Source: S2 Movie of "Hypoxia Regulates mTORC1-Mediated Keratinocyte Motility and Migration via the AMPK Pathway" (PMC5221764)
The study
The authors culture keratinocytes, both primary cells from the skin of newborn BALB/c mice and the human HaCaT line, in normal or low oxygen (2% O2), and study how the AMPK and mTORC1 signalling pathways relate to cell movement, with skin wound healing in mind.

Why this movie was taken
It is part of the single-cell motility assay with drugs that activate AMPK. Four panels, labelled in the frames: N (normoxia, top left), H6 (hypoxia, top right; apparently 6 h), H6+Met (hypoxia with metformin, 500 µM, bottom left) and H6+AICAR (hypoxia with AICAR, 0.5 mM, bottom right). The images are greyscale transmitted light, phase-contrast in appearance, with no fluorescent marker. Cells were sparsely seeded and imaged every 3 min for 3 h in a temperature- and CO2-controlled chamber; the printed clock reads hours:minutes. Scale bars 50 µm. The caption does not name the cell type; the text suggests the primary mouse keratinocytes, but HaCaT is not excluded.

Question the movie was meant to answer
Does the movement of individual keratinocytes differ between normal and low oxygen, and between low oxygen with and without each AMPK activator, and if so how?

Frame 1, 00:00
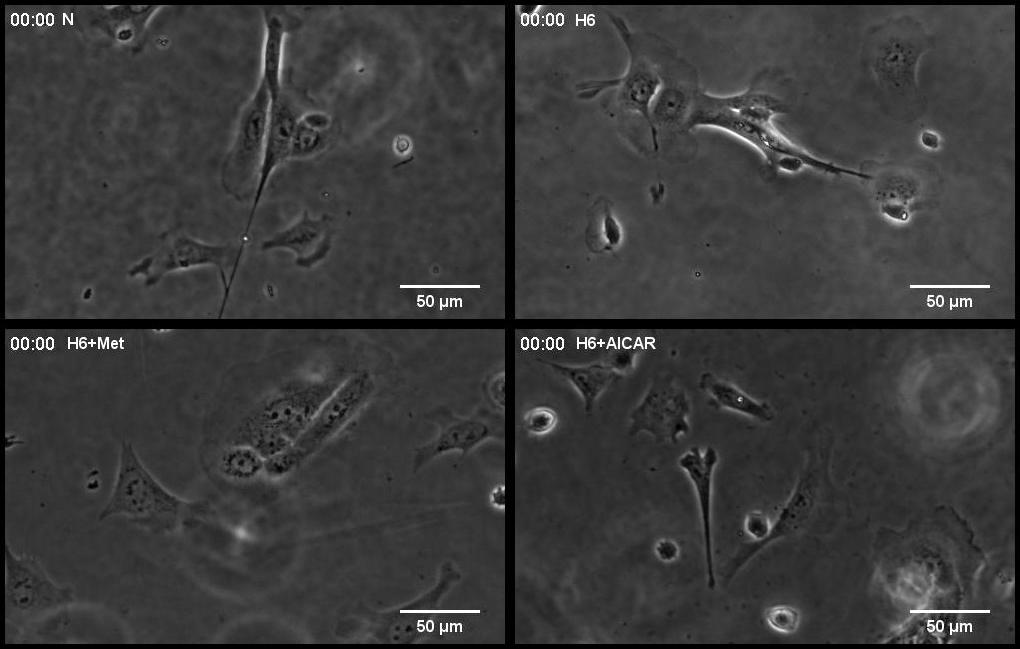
These are sparsely plated keratinocytes, the epidermal cells that crawl across a wound to close it, probably primary mouse cells. Such a cell normally moves by polymerising actin to push out a thin lamellipodium, gripping the substrate through integrin adhesions, then using actomyosin contraction to pull its body forward and release its rear. Low oxygen can stress energy supply and alter AMPK and mTORC1, kinase pathways that sense energy and control growth. Metformin activates AMPK indirectly, largely by inhibiting mitochondrial respiration, whereas AICAR is converted to an AMP mimic. The experiment asks whether raising AMPK activity changes how hypoxic cells crawl.

At the start, all four conditions hold a mixture of shapes. In hypoxia alone, cells in a loose group spread thin, faint lamellae around their nuclei, and a neighbour draws out into a long, narrow process, bright-edged where the cell is thick. The normoxic group also has a very long process. With AICAR, one cell has a broad end and a tapering tail, as polarised crawling cells often do; with metformin, a triangular cell lies near a compact cluster. Small, bright, rounded cells are probably weakly attached or dying. Shape alone cannot give speed or direction, so no treatment effect can be read yet.

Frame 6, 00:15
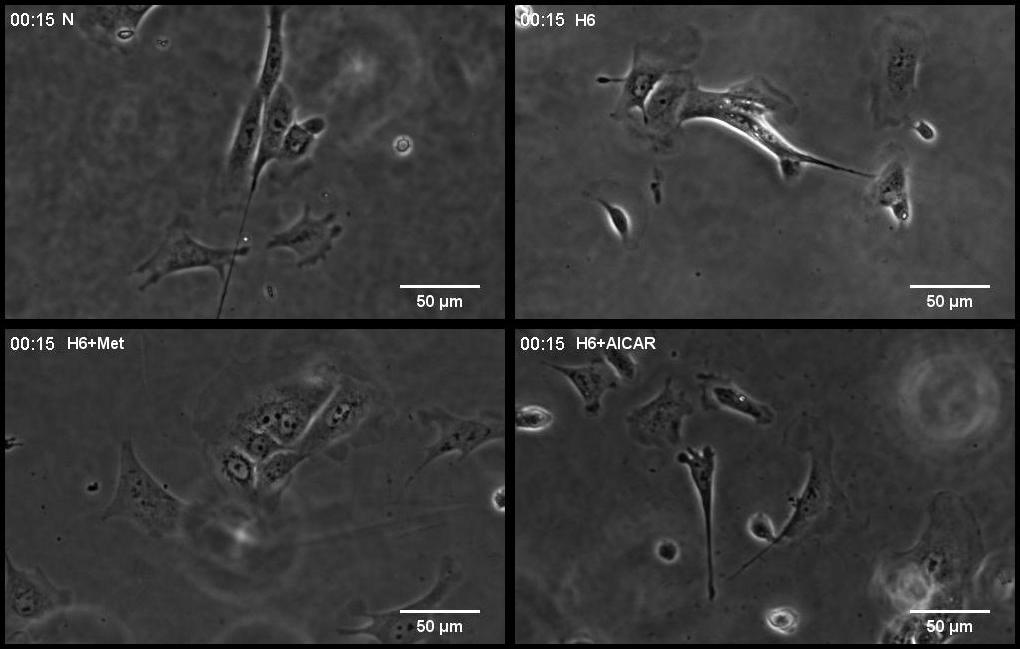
Over these 15 minutes the cells rebuild their edges much faster than they relocate, as expected when actin protrusion, adhesion release and contraction are not yet aligned into steady crawling. In hypoxia alone, a cell at the edge of the loose group pulls in one process within about 3 minutes and shrinks another to a thin, knob-ended stalk, while a broad lamella spreads elsewhere; probably adhesions let go and actomyosin reels the processes in. A small separate cell reverses its polarity: its lamella withdraws from one side, the body rounds up, a new lamella opens opposite, and by 00:15 it trails a tail, with little net travel.

With AICAR, one cell spreads a wide front while its rear thins to a strand, yet the tapered cell stays put. With metformin, the clustered cells shift and spread outward, but the triangular cell hardly moves. Normoxic cells also reshape mostly in place. Protrusion therefore operates in every condition, but differences in migration cannot yet be judged.

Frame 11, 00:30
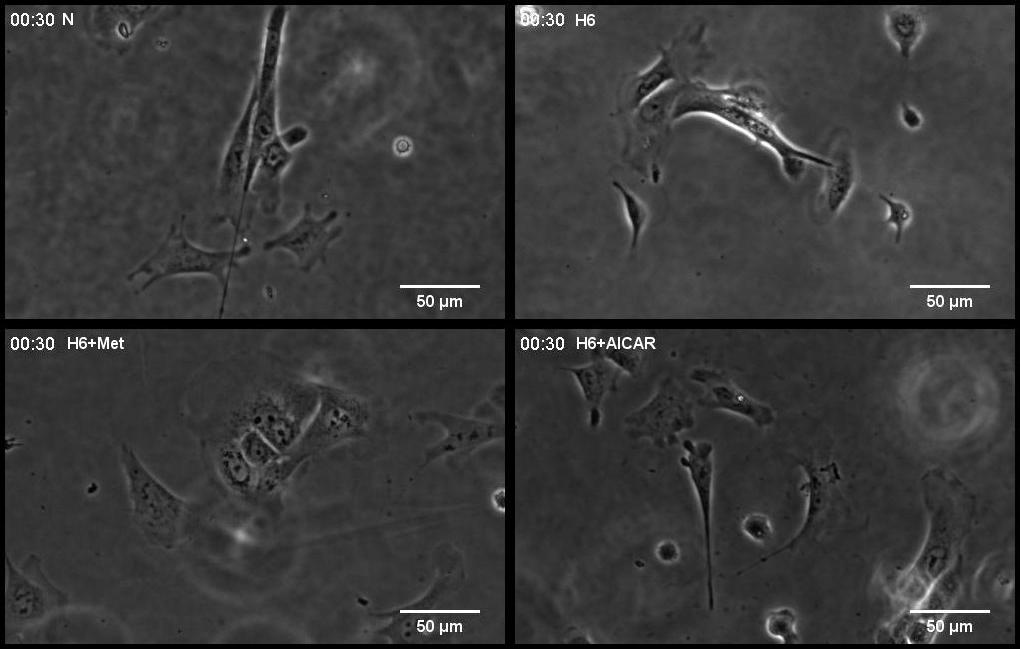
Under hypoxia alone, two cells turn edge activity into real travel. The cell beside the long process parts from a small neighbour by about 00:24 and glides toward the loose group, covering roughly 30 µm in 15 minutes (about 2 µm/min). Its body stretches across the direction of travel behind a thin lamella, as in gliding fish keratocytes, where a wide actin front pushes and myosin contracts the rear. The neighbour's process shortens as this cell arrives; contact may trigger that, or its adhesions may simply have let go. A second cell travels about 20 µm away and finishes with a tail.

Within the group, the stalked cell reels in its stalk and spreads a lamella on another side. The small cell draws out a second tail and shifts only slightly.

Normoxic cells can travel too: two bodies in the group beside the long process each slide about 17 µm along it, a little over 1 µm/min, while the separate spread cells only reshape. With metformin, the triangular cell narrows with little travel; with AICAR, the crescent cell's broad front shrinks to ruffles and the tapered cell stays put. Hypoxia alone has the fastest cells so far, but on few cells.

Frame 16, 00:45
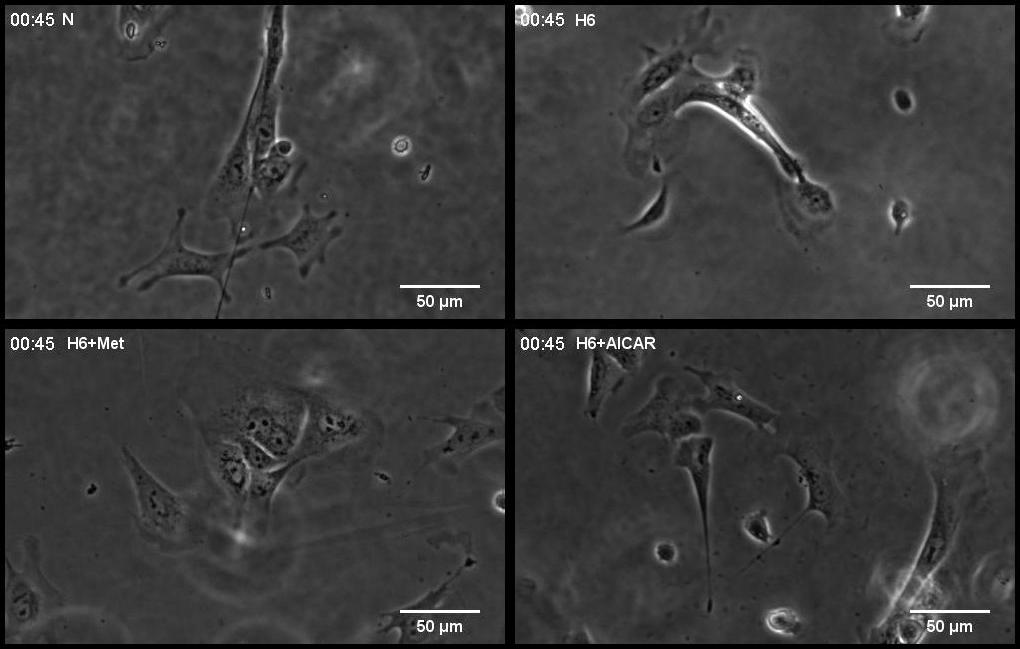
Under hypoxia alone, the gliding keratinocyte stalls at its neighbour's process and re-aims its protrusion. It loses its crosswise shape by about 00:39 and fans a lamella away from the contact by 00:42, yet it is still touching the process at 00:45. This resembles contact inhibition of locomotion, in which contact suppresses Rac-driven actin assembly locally and favours a new front elsewhere. A spontaneous turn would look similar, and the cell has not crawled away.

Other hypoxic cells stay active. The small separate cell withdraws its upper tail, swings round and shifts about 10-15 µm, while the cell that had travelled away crosses the field edge and partly returns. On the elongated cell's back, another cell's body and ruffling lamella become distinct.

In normoxia, a spread cell's process reaches its neighbour, but both bodies barely move. With metformin, the triangular cell and cluster stay put; with AICAR, the crescent cell respreads then narrows, keeping its tail. Hypoxia alone still looks most motile, though turning now limits net travel.

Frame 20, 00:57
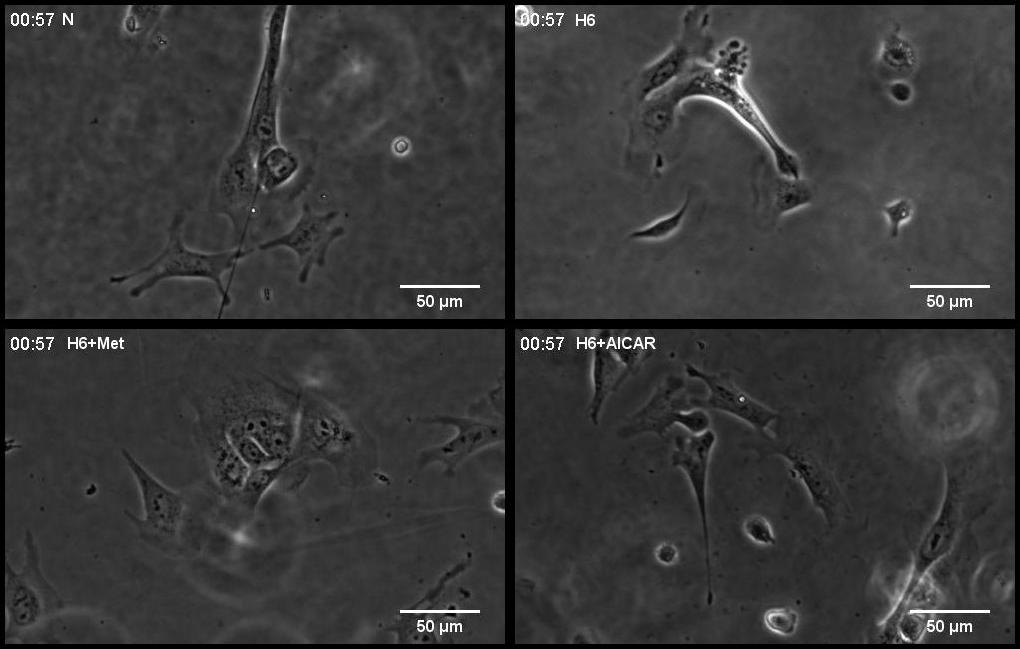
Under hypoxia alone, one keratinocyte switches from ruffling to vigorous blebbing. The cell on the elongated cell's back breaks into a cluster of round blebs between 00:51 and 00:57. Blebs form when actomyosin pressure lifts membrane off its cortex. Apoptosis is the likely cause, but transient blebbing is possible, and one cell cannot implicate hypoxia.

The former glider re-aims again: its lamella points away from the contact until about 00:51, then swings sideways, leaving a straight rear edge. Its body shifts about 13 µm but still touches the process, which weakens the contact-inhibition reading. The cell that had left returns at nearly 3 µm/min until 00:54, then spreads near a small dark cell.

With AICAR, the crescent cell loses its tail strand between 00:48 and 00:51 and extends its opposite end to a neighbour, a reorganisation with little body travel. Normoxic cells mostly stay put, and the metformin-treated triangular cell has crept only about 17 µm since the start. Hypoxia alone still looks most motile, though not persistently directed.

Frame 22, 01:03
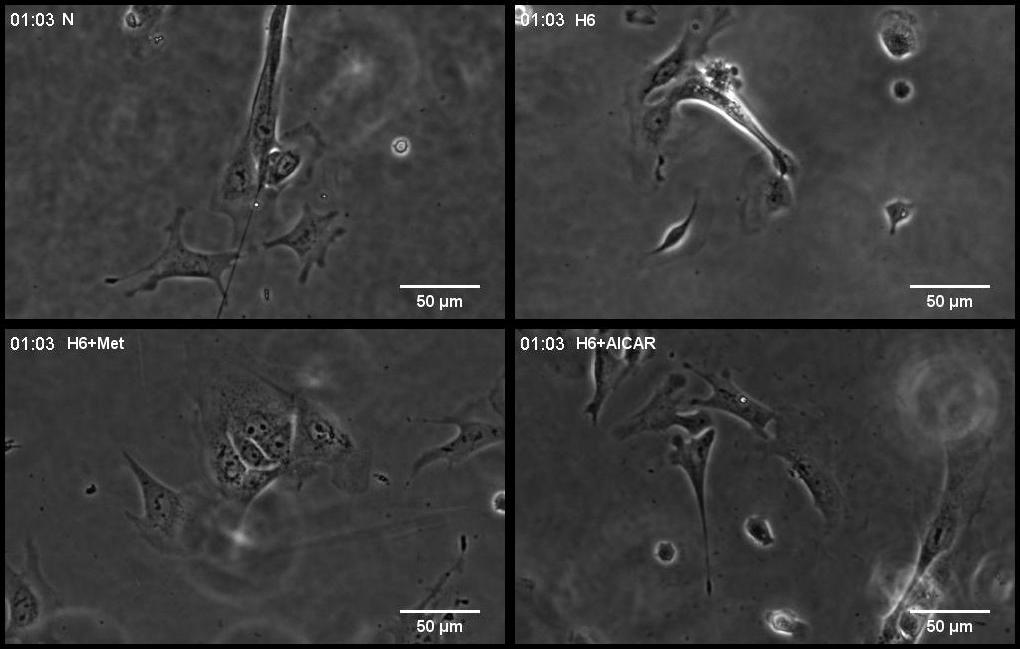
Under hypoxia alone, three keratinocytes relocate while the other conditions mostly remodel edges. The former glider crawls about 10 µm toward its sideways lamella and its straight rear edge collapses. The tip of the neighbour's process follows part of the way, joined by a narrow neck, so the contact probably bears tension through cell-cell adhesion; this could explain why it has not escaped. The small separate cell shifts about 10 µm with a tail at each end. The cell that had returned moves roughly 13 µm away from the small dark cell, almost all after 01:00, so travel comes in bursts.

The blebbing cell's separate blebs condense into a bright, granular mass against the elongated cell. It has not respread, which favours apoptosis without proving it.

In normoxia, a process-to-neighbour contact breaks after 01:00 with little body movement, and the rounded cell spreads a lamella. With metformin the triangular cell stays put, as does the tapered cell with AICAR.

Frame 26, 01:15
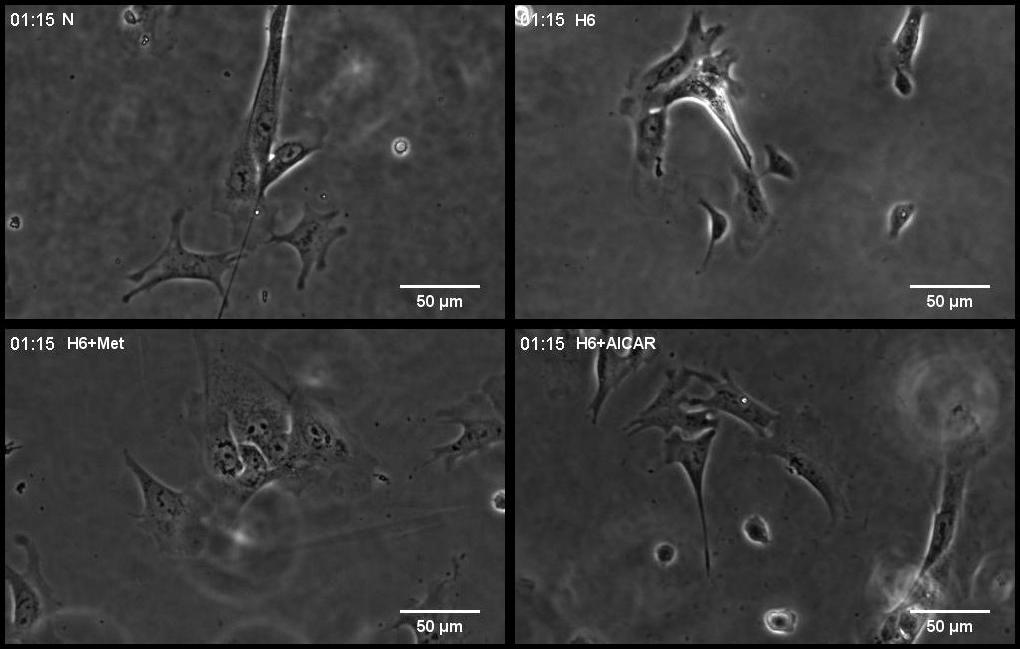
Under hypoxia alone, a crawling keratinocyte turns its whole axis into a front. The small spindle-shaped cell bows into a crescent by 01:12 and travels convex side first, dragging its tails, about 25 µm in 12 minutes (2 µm/min). Actin assembly along one long side, with contraction holding in the ends, would explain this sideways glide.

The elongated cell's long process swings about 20 µm, fastest at the end, and so uncovers a dark triangular body joined to its junction with the former glider by only a fine strand at 01:15. That body is a small cell that has lain against the elongated cell's flank since the first frame; it barely moves, and the process sweeps off it as if under tension. The former glider elongates with its lamella pointing away, still attached.

The blebbing cell flattens by 01:09, rounds into blebs at 01:12 and extends processes again by 01:15. Blebbing that reverses weakens my leaning toward apoptosis.

In normoxia, the rounded cell trades its lamella for a spindle shape. With AICAR, the tapered cell's tail shortens by about 10 µm. With metformin, the triangular cell barely moves.

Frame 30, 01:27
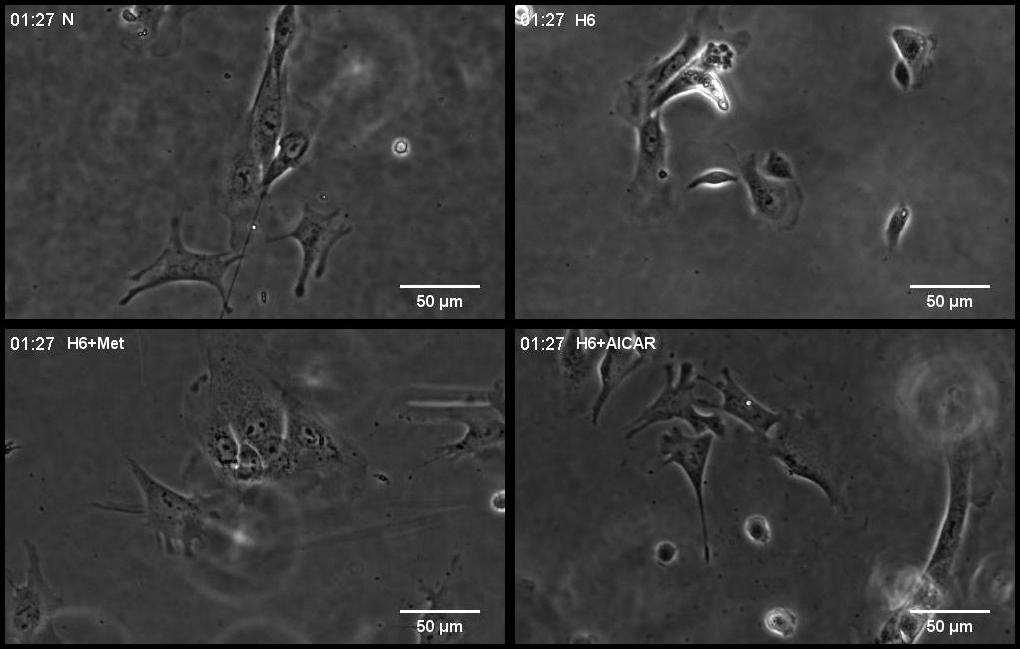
Under hypoxia alone, the long process proves to be under tension: its link to the former glider fails between 01:21 and 01:24. The freed tip recoils about 25 µm by 01:24 and retracts further by 01:27, as expected when actomyosin contraction loses its anchor. The former glider loses its stretched shape and fans a broad lamella away from the old contact, so the earlier reading of a tethering contact is strengthened.

The spindle cell touches the former glider by about 01:21, then turns toward the group, gliding crosswise behind a thin lamella at roughly 2 µm/min. Contact may have re-aimed its front. The stalked cell's partner in the group also spreads a wide lamella.

The blebbing cell contracts into blebs again from 01:21; apoptosis and recurrent blebbing both remain possible.

Normoxic cells mostly remodel processes. With AICAR, a new cell crosses the field edge beside the upper group after 01:15, leading with a broad, faint lamella, while the tapered cell stays put. With metformin, a thin projection appears against the triangular cell by 01:24; a matching loose fibre lay elsewhere in the field at 01:21, so a drifting fibre that stuck is more likely than a protrusion. The body barely moves.

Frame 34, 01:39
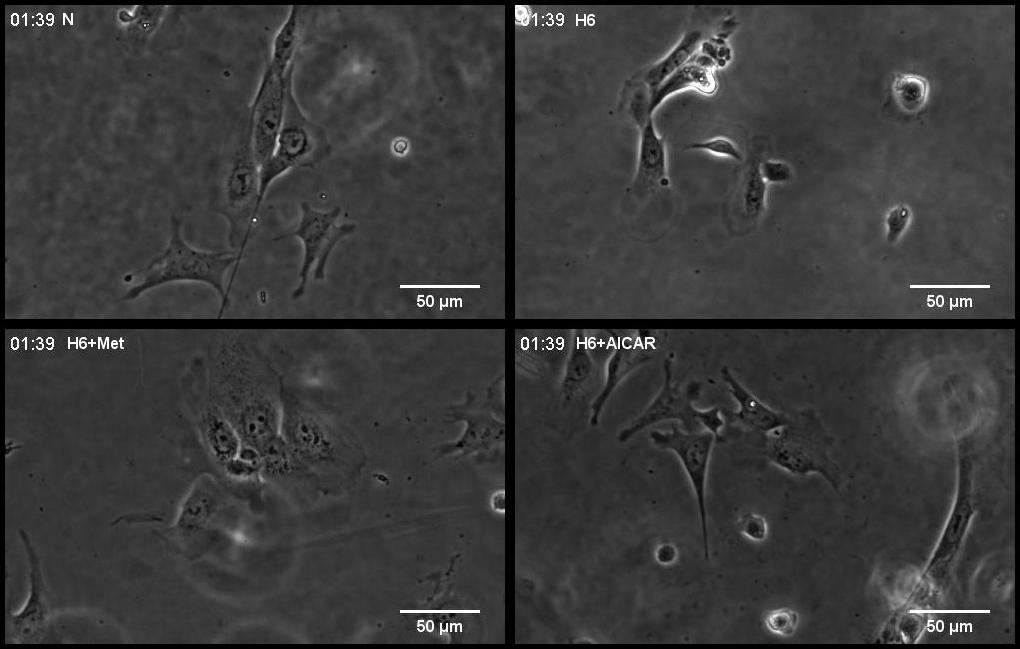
Metformin-treated keratinocytes can travel too: the triangular cell releases its pointed end and jumps about 15 µm toward the cluster between 01:30 and 01:33. That outpaces the crawling seen here, so probably an adhesion failed and stored actomyosin tension pulled the body forward. It then spreads a rounded lamella facing the cluster, with little further advance. The fibre beside it is dragged along, then lies clear of the body by 01:39, so it is not needed to explain the jump.

Under hypoxia alone, the spindle cell keeps gliding crosswise at about 1.6 µm/min, and the stalked cell's partner advances roughly 10 µm behind its lamella. The former glider loses its lamella beside the dark cell, then opens one on the opposite flank as they touch, consistent with contact-driven repolarisation. The returning cell travels about 25 µm onto its small neighbour and rounds up; the two can no longer be separated. The blebbing cell has not respread, leaving apoptosis plausible.

In normoxia the spindle-shaped cell respreads; with AICAR, cells remodel contacts while the tapered cell stays put.

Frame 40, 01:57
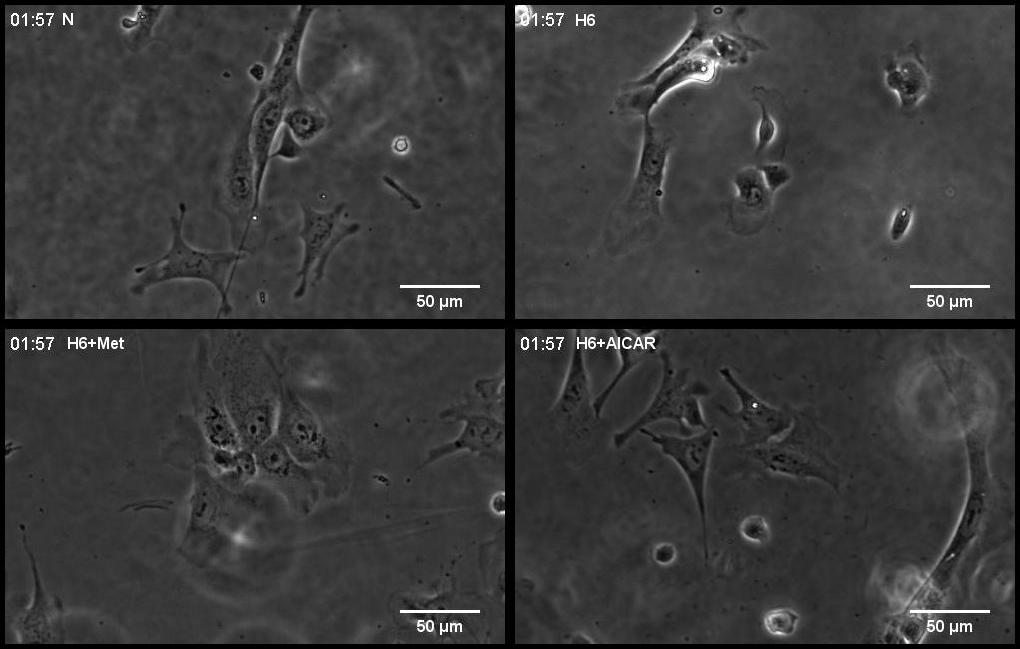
Under hypoxia alone, the spindle cell rebuilds its polarity while still travelling. Its leading end fans out by 01:45, the tail withdraws and the body rounds up by 01:51, and by 01:57 it is a spindle again, turned roughly 90°, with a new lamella pointing away from the former glider. It covers about 30 µm (1.7 µm/min), so its substrate grip was probably reduced but never lost.

The former glider spreads toward it, then withdraws that side by 01:57 and opens a lamella opposite. Mutual contact inhibition would fit, although the former glider remains against the dark cell. The stalked cell's partner enlarges its lamella but advances only slightly.

The blebbing cell flattens and extends processes again by 01:57, which favours recurrent, reversible blebbing over the apoptosis I kept open.

In normoxia, the respread cell pulls about 15 µm along its neighbour, exposing a triangular body. With metformin, the triangular cell spreads against the cluster. With AICAR, the cell that entered at the field edge crawls about 15 µm behind a broad, thin lamella while its rear draws out into a tail; the tapered cell stays put.

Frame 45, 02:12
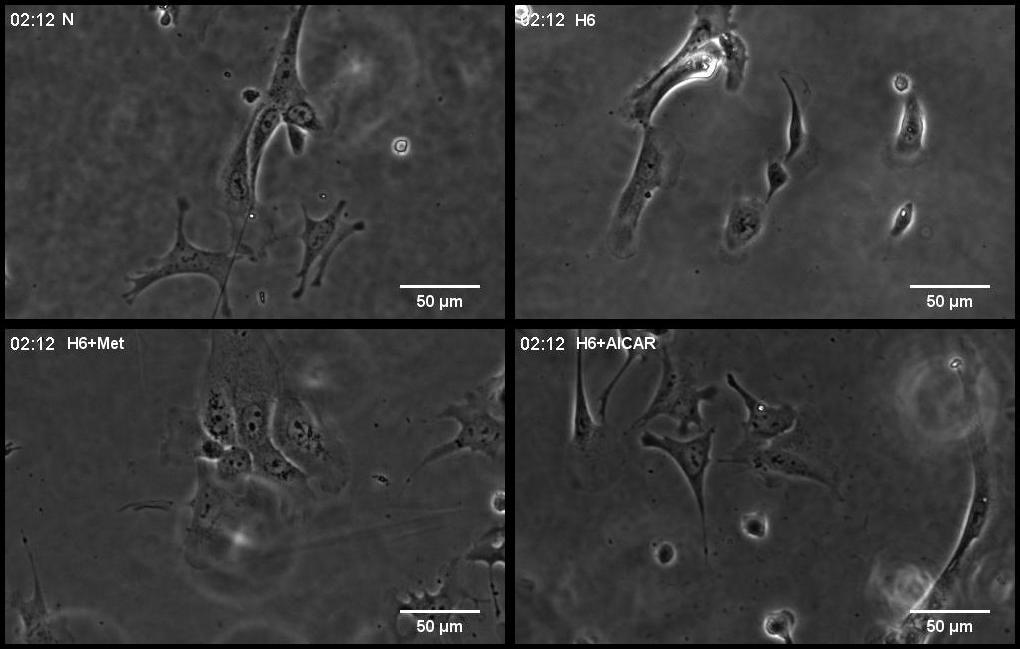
Under hypoxia alone, two neighbouring pairs are pulled apart as one cell of each crawls off. The former glider follows its lamella about 20 µm from the dark cell, fastest before 02:06. Their junction stretches to a neck and then to a thin tail on the dark cell, whose tip still reaches the glider's edge at 02:12. The dark cell stays put, so traction is probably stretching the contact without yet breaking it.

The returning cell emerges from its overlap and, from about 02:03, moves roughly 20-25 µm from its small, rounded neighbour, so the two have not fused.

The spindle cell bows again and glides convex side first for about 20 µm, slowing by 02:06 as its end nears the dark cell. The stalked cell's partner narrows its front and opens a lamella on its flank. The blebbing cell spreads a flat lobe, further weakening apoptosis.

Normoxic and metformin-treated bodies barely move. With AICAR, the cell that entered at the edge advances about 19 µm (1.3 µm/min) behind its broad lamella, so crawling persists here. Another cell's long process ends in a bright knob by 02:12, probably after its far anchor failed, while the tapered cell stays put.

